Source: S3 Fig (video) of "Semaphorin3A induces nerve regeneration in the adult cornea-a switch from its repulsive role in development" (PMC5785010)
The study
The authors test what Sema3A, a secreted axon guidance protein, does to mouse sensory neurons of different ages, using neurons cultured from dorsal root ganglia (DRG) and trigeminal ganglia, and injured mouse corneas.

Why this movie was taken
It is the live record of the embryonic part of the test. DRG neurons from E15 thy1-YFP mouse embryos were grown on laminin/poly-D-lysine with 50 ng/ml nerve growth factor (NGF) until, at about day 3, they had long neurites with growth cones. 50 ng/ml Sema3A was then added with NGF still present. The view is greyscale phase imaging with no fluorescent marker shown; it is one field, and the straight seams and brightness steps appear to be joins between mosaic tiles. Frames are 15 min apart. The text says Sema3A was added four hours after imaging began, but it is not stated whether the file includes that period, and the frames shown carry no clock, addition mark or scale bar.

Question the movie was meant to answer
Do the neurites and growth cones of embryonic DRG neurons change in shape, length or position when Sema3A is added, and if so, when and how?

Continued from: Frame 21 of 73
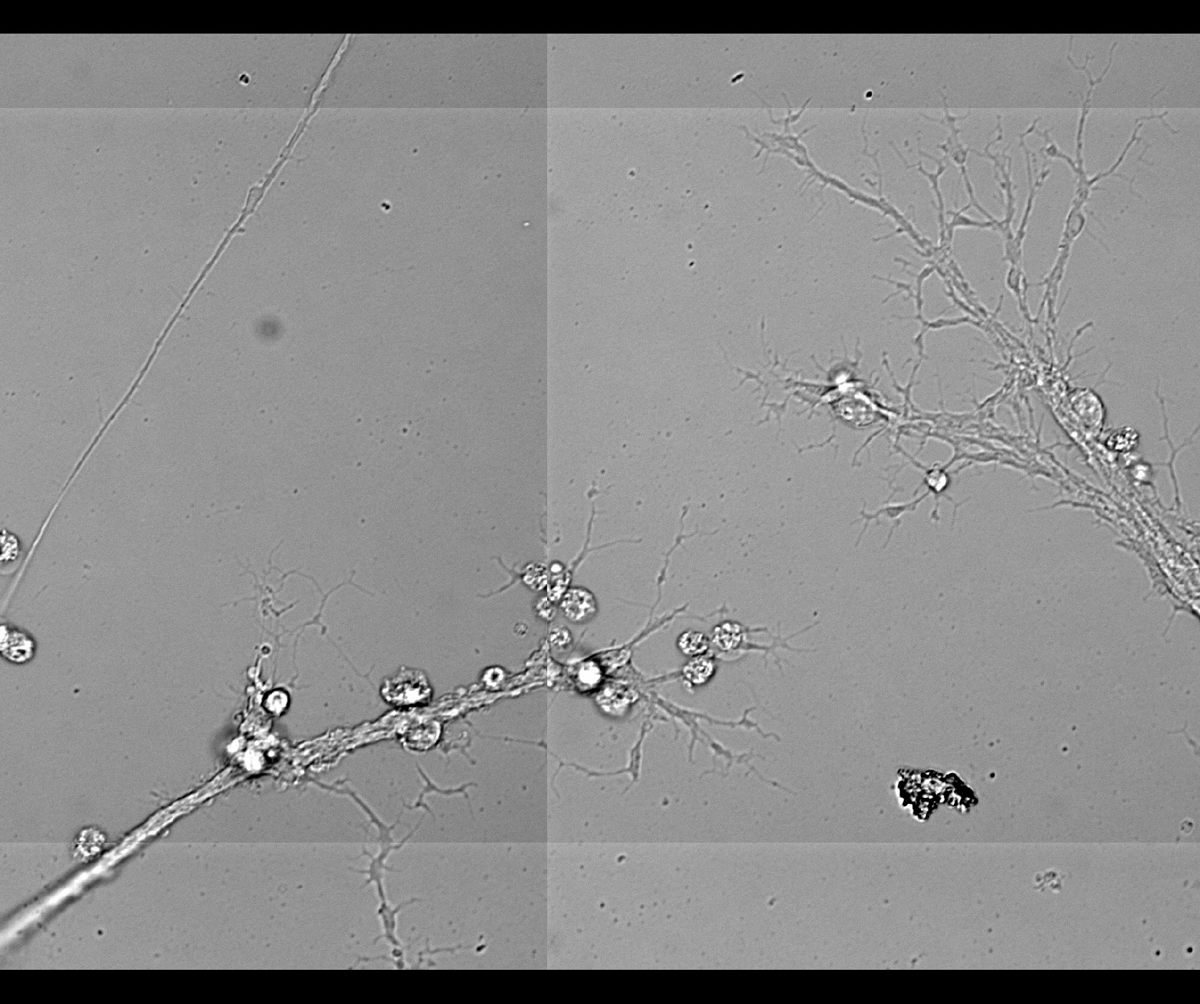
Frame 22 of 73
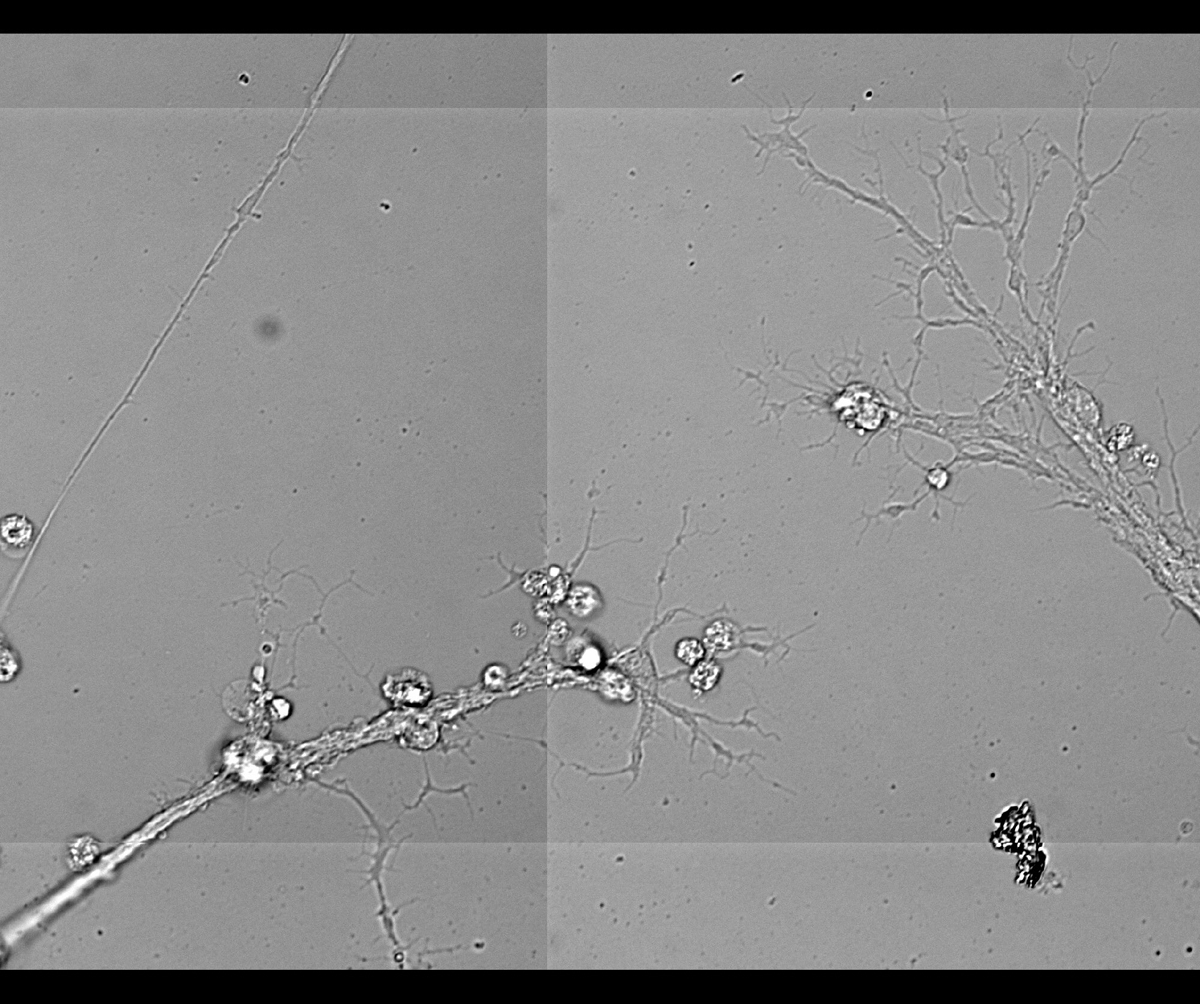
The first clear loss of an axon tip comes in the upper arbor. Its outermost branch, which ended in a continuous fork 15 minutes ago, now stops short, with only specks left where the fork was. That could be fragmentation or fast withdrawal leaving membrane behind. Neighbouring tips keep their filopodia, so this is a local event and not yet a general collapse.

In the lower end arbor, the newly spread cell flattens across the roots of the branches. Its edge bridges the upper branches, and a broad process runs onto the downward branch, so the stem there looks thick because the cell covers it. The thinning branch's knob stays put beyond its fine strand.

On the upper arbor's lower branch, the bright body and the oval cell form one compact, knobby cluster. This resembles apoptotic blebbing, though two cells rounding up together could look similar. At the former kink, a pale, smooth sphere appears beside the side arbor's stem, possibly a swollen membrane bleb.

If the baseline is included, this is about 75 minutes into Sema3A. Neither the tip loss nor the cell changes can be tied to it.

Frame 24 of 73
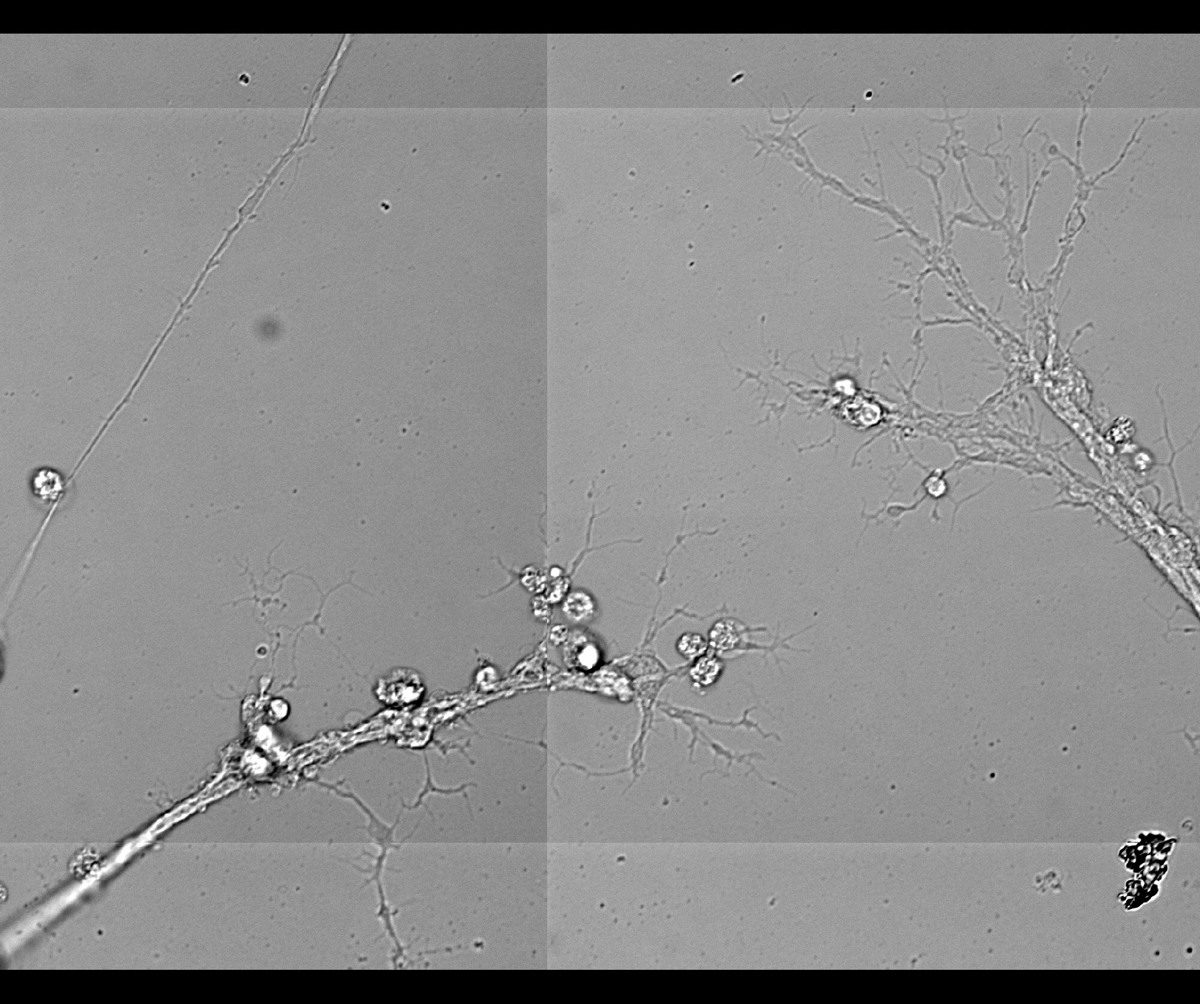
The upper arbor loses a second outer tip while its shaft tightens. The branch next to the outermost one still carries a continuous fan of fine endings 15 minutes into the interval; by the end the whole fan is a row of beads lying in place. Thin side filaments nearby turn to specks too. Such abrupt beading fits cytoskeletal breakdown or rapid withdrawal leaving membrane trails, and the sharp branches beside it make a focus effect unlikely. The broad growth cone on the far side of the arbor keeps all its filopodia. Meanwhile the bundle's lower edge pulls straighter, leaving a small side branch behind as thin threads, probably through tension or weaker adhesion along the shaft.

In the lower end arbor, the flat cell spreads into a sheet that links three branch roots, and could add traction there. On the upper arbor's lower branch, the knobby cluster separates into a small bright sphere and an oval body, so at least two cells were overlapping. At the former kink, the pale sphere disappears.

If the baseline is included, Sema3A has been present for about 1 h 45 min. Outer growth cones are failing one by one rather than together.

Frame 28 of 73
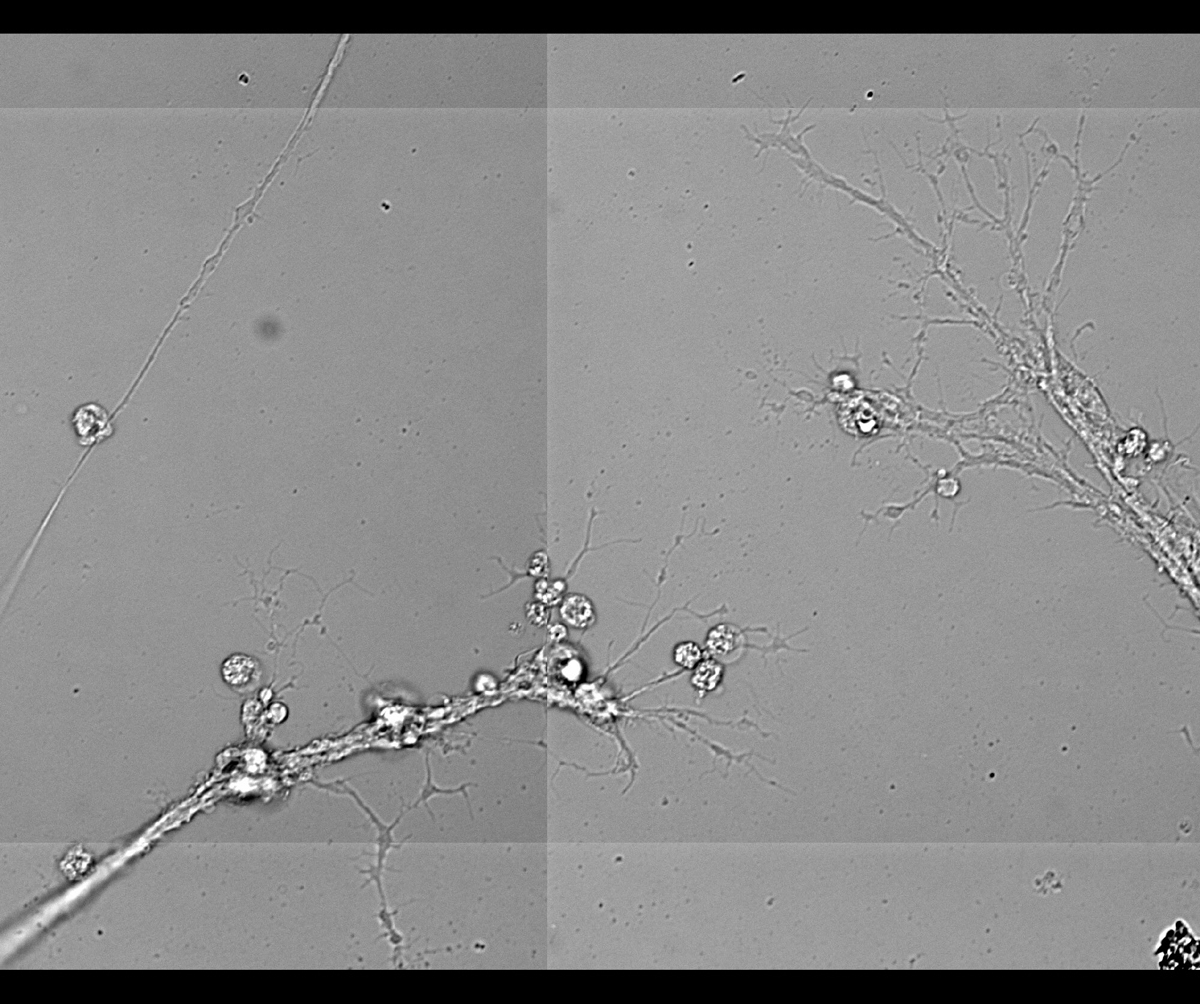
The lower axon bundle begins to draw back from its arbor. The flat cell that bridged the branch roots contracts toward the bundle within about 30 minutes, and the hub then slides slightly baseward, mostly in the last half hour. Its branches are left as thin, straight threads to tips that have hardly moved, and the downward branch is uncovered as the cell's broad process withdraws. The cell's contraction may add to the pull of the axons themselves.

In the upper arbor, the two failing outer branches shorten further into beads, so there the loss runs from the tips inward. A flat cell slides along the bundle toward the fork, and the lower branch thins ahead of its oval cell, while the broad growth cone opposite stays spread.

Actomyosin contraction overcoming shaft adhesion probably drives the lower bundle. In other NGF-fed embryonic DRG cultures, Sema3A makes axons retract gradually over three hours (PMC2217550). If the baseline is included, this is about 2 h 45 min after addition, so a response is now plausible. NGF decline, phototoxicity or pulling by attached cells remain alternatives.

Granular round cells come and go beside the side arbor and long neurite, so they are probably loose or dead rather than migrating.

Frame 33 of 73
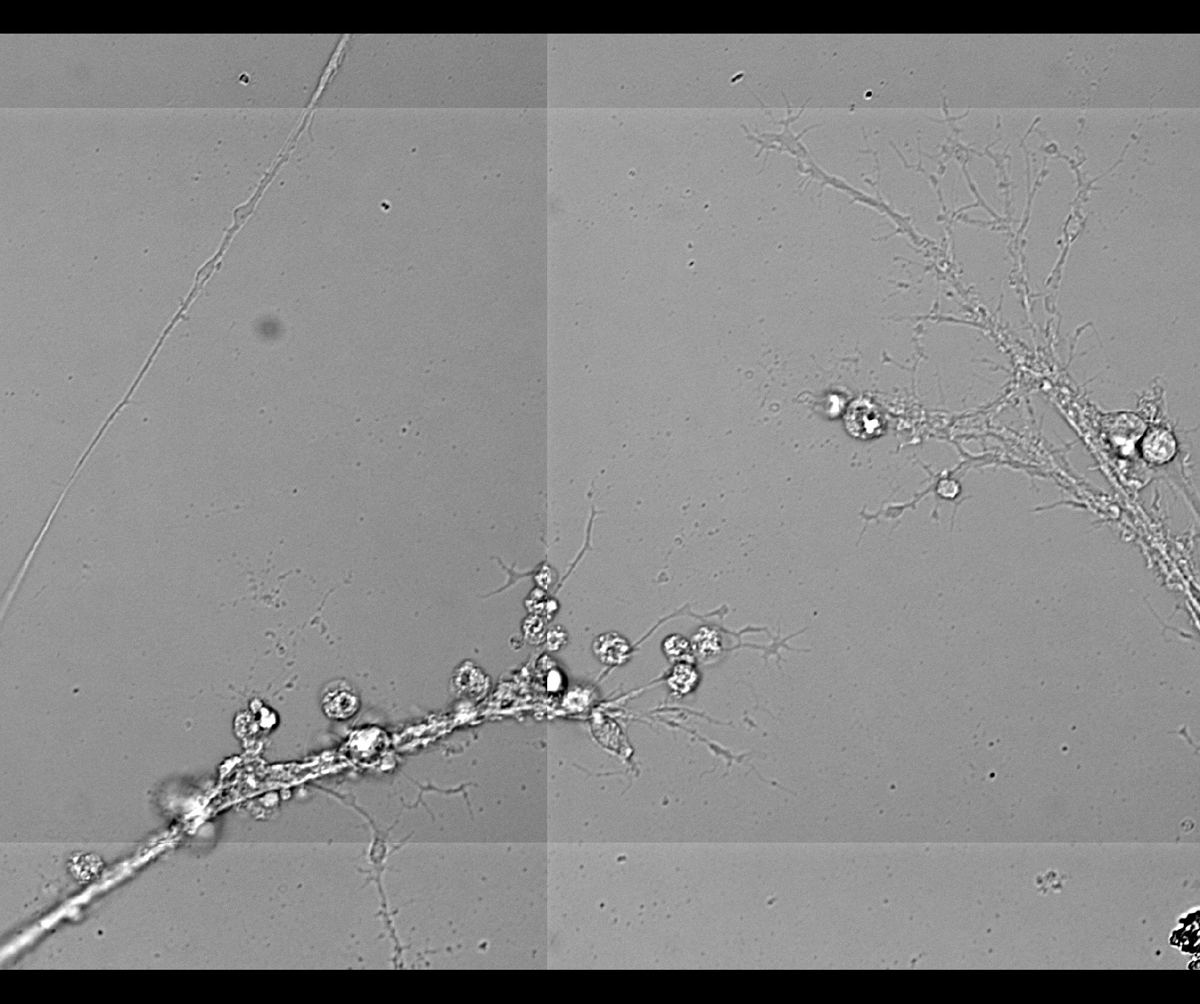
The axons are now being lost branch by branch, some by breaking up in place rather than withdrawing. The side arbor at the former kink keeps continuous branches for about 30 minutes, then within 15 minutes becomes rows of beads on the laminin. That looks like cytoskeletal breakdown, as in degenerating axons, though rapid withdrawal can leave similar membrane trails. These branches outlasted the rounding of the cell beside them by over two hours, or were partly its own processes.

At the lower hub an upward branch has also shrunk to scattered beads, and one fork of the downward neurite separates from its stem while a cell crawls out onto that stem as an oval body with a leading process. In the upper arbor, bundle cells and the oval cell on the lower branch round up, and the tips ahead of that cell fragment. The outer branches that had begun to bead recede further, while the broad growth cone opposite remains spread.

The round cell beside the long neurite drifts to the lower bundle, confirming it was loose.

If the baseline is included, this is about four hours into Sema3A. Slow retraction fits, but widespread cell rounding also suggests general stress.

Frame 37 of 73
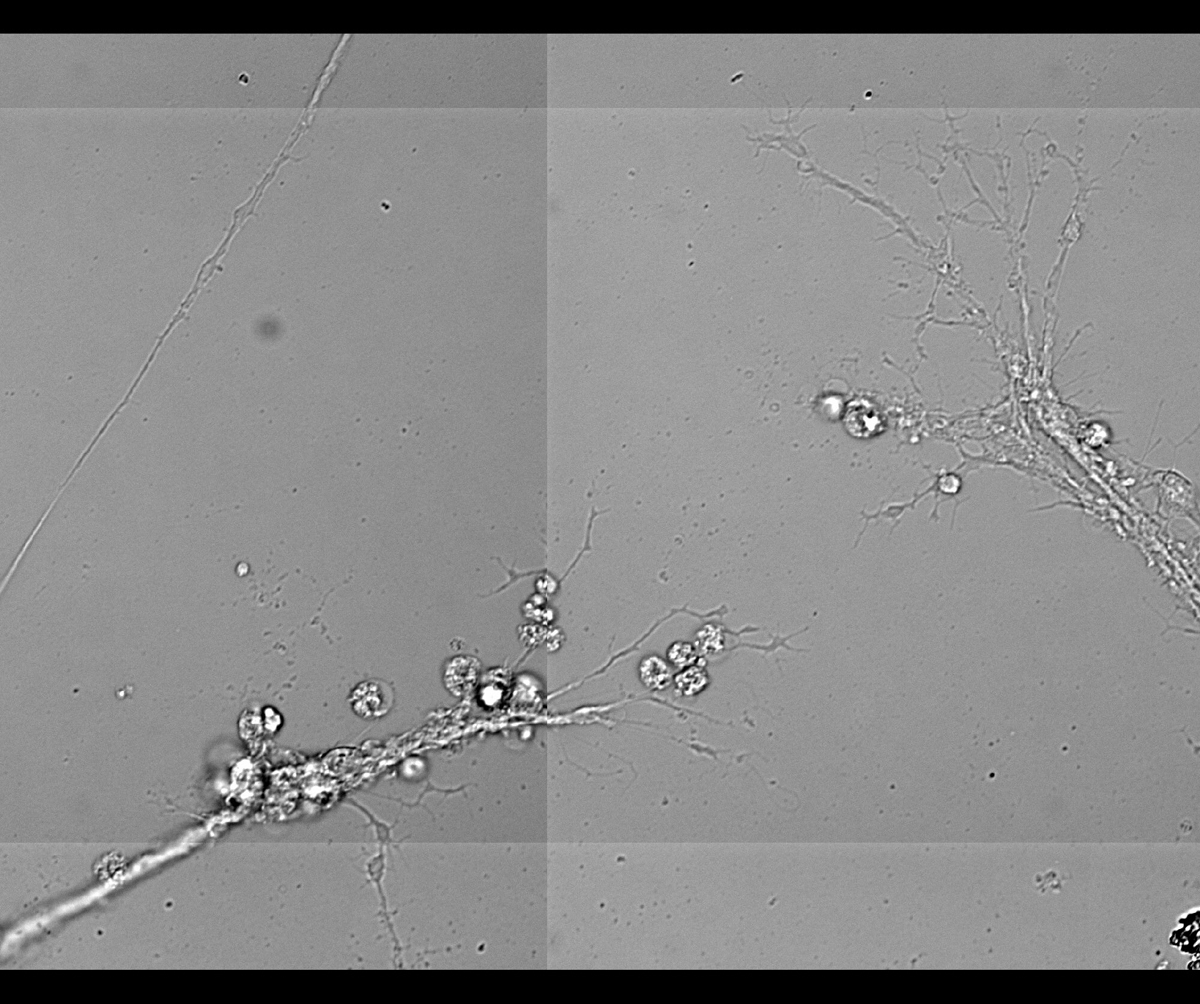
The lower axon bundle keeps drawing back from its anchored tips, most clearly in the last half hour. Its hub cells slide toward the bundle's base, leaving longer, straight branches behind, and the forward tips still hold with their spiky ends. The oval cell on the downward neurite is pulled in, leaving faint threads. The bundle's cells also slide baseward and pile into a clump at the former kink. This fits actomyosin shortening of the shaft, with the cells probably carried along or adding traction.

In the upper arbor, the fork recedes slightly and its branches straighten, though most tips hold. One of the two rounded bundle cells spreads within about 15 minutes into a flat oval cell with fine processes; the other moves toward the tips. That weakens my idea of widespread stress: at least some rounding is reversible, perhaps as part of migration or division.

The long neurite barely changes, so the response differs between axons. If the baseline is included, this is about five hours into Sema3A: shaft retraction with persistent growth cones, not uniform collapse.

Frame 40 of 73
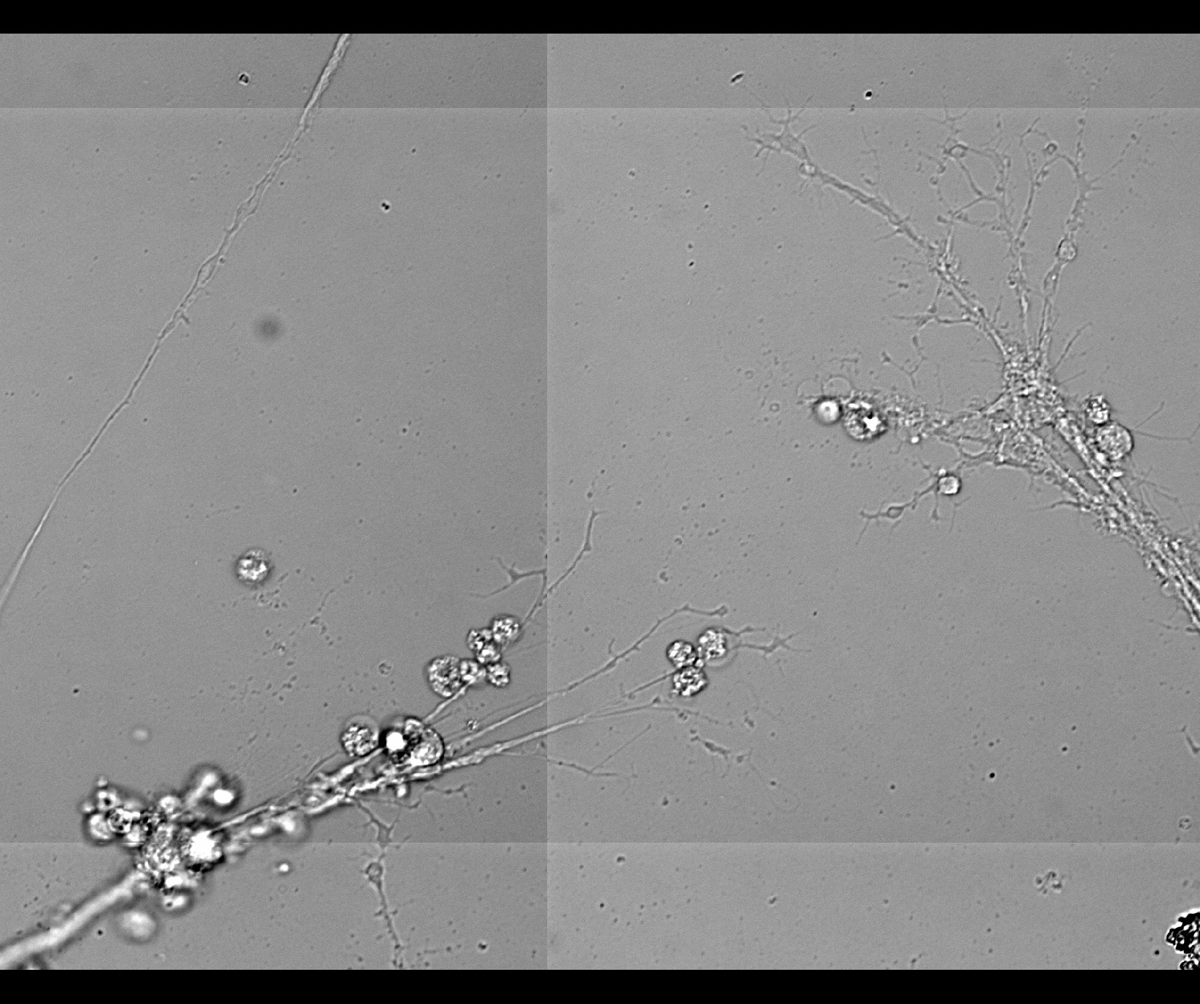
The lower axon bundle retracts faster, and its shaft is now coming apart into separate strands. Its cell clump and hub slide baseward throughout these 45 minutes, with the largest shift in the last 15, when the shaft between them opens into several thin, taut strands. The forward tips stay spread and anchored, so the branches behind them lengthen as the hub withdraws. Higher tension pulling toward differently placed anchors could overcome axon-axon adhesion and unzip the bundle; loss of its covering cells may help. The clump becomes bulky and partly out of focus, so it is probably lifting off the laminin as it is carried along.

In the upper arbor, granular material and cell bodies crowd the fork while most tips hold. The flat oval cell seems to round up again, suggesting its spreading was transient.

If the baseline is included, this is nearly six hours into Sema3A. Sustained shaft contraction fits better than growth-cone collapse, but without a control field the trigger stays unproven.

